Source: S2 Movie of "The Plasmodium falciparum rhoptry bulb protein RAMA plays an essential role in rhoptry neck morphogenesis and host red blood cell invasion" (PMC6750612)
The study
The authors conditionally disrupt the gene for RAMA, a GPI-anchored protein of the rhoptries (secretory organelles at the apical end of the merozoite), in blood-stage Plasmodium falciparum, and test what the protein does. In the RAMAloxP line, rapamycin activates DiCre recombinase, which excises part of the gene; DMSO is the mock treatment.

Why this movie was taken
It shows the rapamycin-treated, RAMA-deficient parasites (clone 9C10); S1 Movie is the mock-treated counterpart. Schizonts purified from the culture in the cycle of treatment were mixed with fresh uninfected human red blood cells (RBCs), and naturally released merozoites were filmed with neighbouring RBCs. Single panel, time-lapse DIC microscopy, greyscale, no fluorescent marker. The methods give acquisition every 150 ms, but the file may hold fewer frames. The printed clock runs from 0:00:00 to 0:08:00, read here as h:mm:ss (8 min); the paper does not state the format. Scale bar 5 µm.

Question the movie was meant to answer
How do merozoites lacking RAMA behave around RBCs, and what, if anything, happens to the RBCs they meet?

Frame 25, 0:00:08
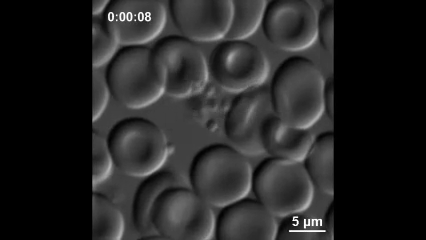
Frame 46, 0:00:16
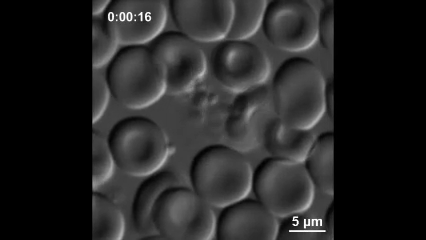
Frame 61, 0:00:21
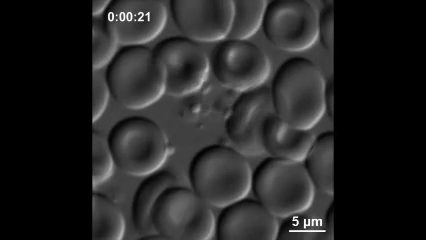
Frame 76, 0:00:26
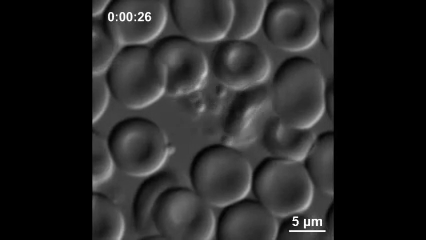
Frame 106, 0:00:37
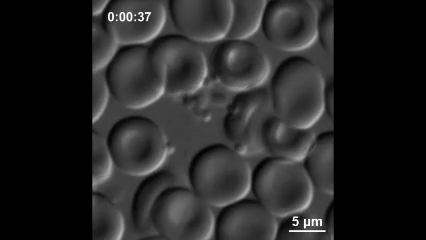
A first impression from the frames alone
Strong, repeated host deformation is never followed by crenation: the two host responses come apart. Seen: red cells are notched, flattened and pinched in several bouts during the first 40 s. They recover each time, and no cell in the field becomes spiky up to 8:00, despite minutes of further contact. Established: strong deformation usually precedes invasion, and echinocytosis is linked to events around rhoptry release and the Rh5-basigin step. Inference: RAMA-deficient parasites keep the adhesion and pulling machinery but probably fail at, or just before, the step that delivers rhoptry material to the host. This goes beyond simple failure to invade, because it places the failure between two host responses. It rests on one release.

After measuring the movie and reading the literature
RAMA-less parasites tug red cells without spiking them
In one film, malaria parasites lacking the protein RAMA strongly deformed two red cells, both sprang back, and none of the twelve red cells scored turned spiky, which is the result the source paper itself counts over about 20 releases and reports.

What could not be tested comes first: a film of unmarked cells cannot show rhoptry discharge, calcium entry or Rh5 release, and there is no second RAMA-null film. Spikes were scored by eye, because my outline measure failed its control.

A merozoite usually tugs a red cell, enters, and the cell turns spiky. The first reader saw tugging without spikes in RAMA-deficient parasites. That holds. Two of two strongly deformed cells recovered. The overlapped cell dips to 0.76 correlation with its first frame at 9-11 s and returns to about 0.96; the folded cell dips to 0.65 in the first 40 s and to 0.49 at 85-87 s, ending at 0.91, and fixed regions agree. None of twelve scored cells was spiky at any of ten time points. The deepest bout is after the first 40 s. The cupped cell gives mixed numbers (0.90 tracked, down to 0.57 fixed), so how far it was deformed is unsettled.

In the mock-treated film four of six tracked cells become spiky between about 3:20 and 5:20. Against a strict link, one contacted cell stayed smooth and one crumpled then rounded up without scored spikes. By my reading 5 of about 20 mock releases also had no spiky cell, so this single film is weak evidence. The paper's pooled count, zero in about 20 RAMA-null releases with similar deformation, carries the claim.

The inferred cause, failure at or before rhoptry delivery, fits the rounder rhoptries, weak RON2, RON3 and RON4 staining and intact Rh5 staining. Blocking AMA1-RON2 still allows spikes but blocking Rh5-basigin does not, which places the block at or before discharge. Faulty Rh5 presentation or a missing spike-inducing component remain open.

Nothing here is new. Abstract, Results, Fig 3C, movie legend and Discussion of the source state it. The nearest independent work, PMC4344246, separated the two responses with inhibitors; other mutants show the same or other combinations. All seven figures were seen.

One unremarked event, a body that settles on the overlapped cell and fades, is a single case that focus explains well enough. The finding is real, but it is the paper's own headline.

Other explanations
1. Failure at the Rh5-basigin contact: blocking it gives the same picture. Rh5 is stored normally; its presentation is untested. About 15%, and it overlaps with faulty discharge because Rh5 is itself listed among rhoptry proteins.
2. Discharge happens but the unidentified crenation-inducing component is missing: the authors allow this. About 15%, overlapping with 'not competently' above.
3. Chance in one release: this film alone cannot exclude it, since about a quarter of DMSO releases also score zero. The pooled zero in about 20 RAP releases makes it very unlikely for the phenotype, under 2%.
4. Cells in this field cannot crenate (crowding, overlap, medium): no spiky cell in S2 proves they can; S1 is sparser and has an already spiky cell at frame 1. Pooled data argue against. About 3%.
5. Filmed too briefly: 8 min leaves 5.9 min after the 128 s bout (2.7 min after the single dip at 320 s); published delay from internalisation to echinocytosis is 20-60 s, and in S1 about 2-3 min from contact by eye. About 2%.
6. Focus or drift: shifts small; edges soften from 29.9 to about 25, which would not hide spikes. Under 1%.
7. Unexcised parasites in the RAP culture: excision and loss of RAMA p60 are near complete; an unexcised minority appears only over later cycles. It would add spikes, not remove them. Under 1%.

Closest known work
Nearest: PMC6750612, the source (opened): the same finding and inference, with counts. Nothing of the main finding is left as new; only the timing of bouts in this one film is added.
PMC4344246, Weiss 2015 (opened, passages): blocking Rh5-basigin or removing external calcium leaves deformation without echinocytosis; blocking AMA1-RON2 leaves echinocytosis. Same separation of the two responses, by inhibitors and not RAMA loss.
PMC9712106 (opened, passages): Rh5-deficient parasites deform without invasion or echinocytosis; a PTRAMP-deficient video also lacks the calcium signal. Other proteins.
PMC11441699 (opened, passages): RON11 loss keeps strong deformation, blocks invasion (0/53), but echinocytosis occurs in 33/44. Differs in the spikes.
PMC7644091 (opened, passages): actomyosin disruption blocks deformation, not echinocytosis: the reverse separation.
PMC7075938 and PMC8828742 (CERLI1, CERLI2; opened by word search for echinocytosis and deformation, no match).

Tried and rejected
Outline roughness: caught neighbouring edges and did not separate control spiky cells (0.87-1.77 px) from smooth ones (0.44-1.08 px); main-film values reach 2.3 px from the same tracing errors, so it is no evidence either way. DoG texture of fixed regions: affected by drift and focus. Fixed discs against tracked patches: agree for the overlapped and folded cells, disagree for the cupped cell, so my earlier 'hardly changes' for it is withdrawn. Internalised bead: cannot be shown in unmarked DIC.

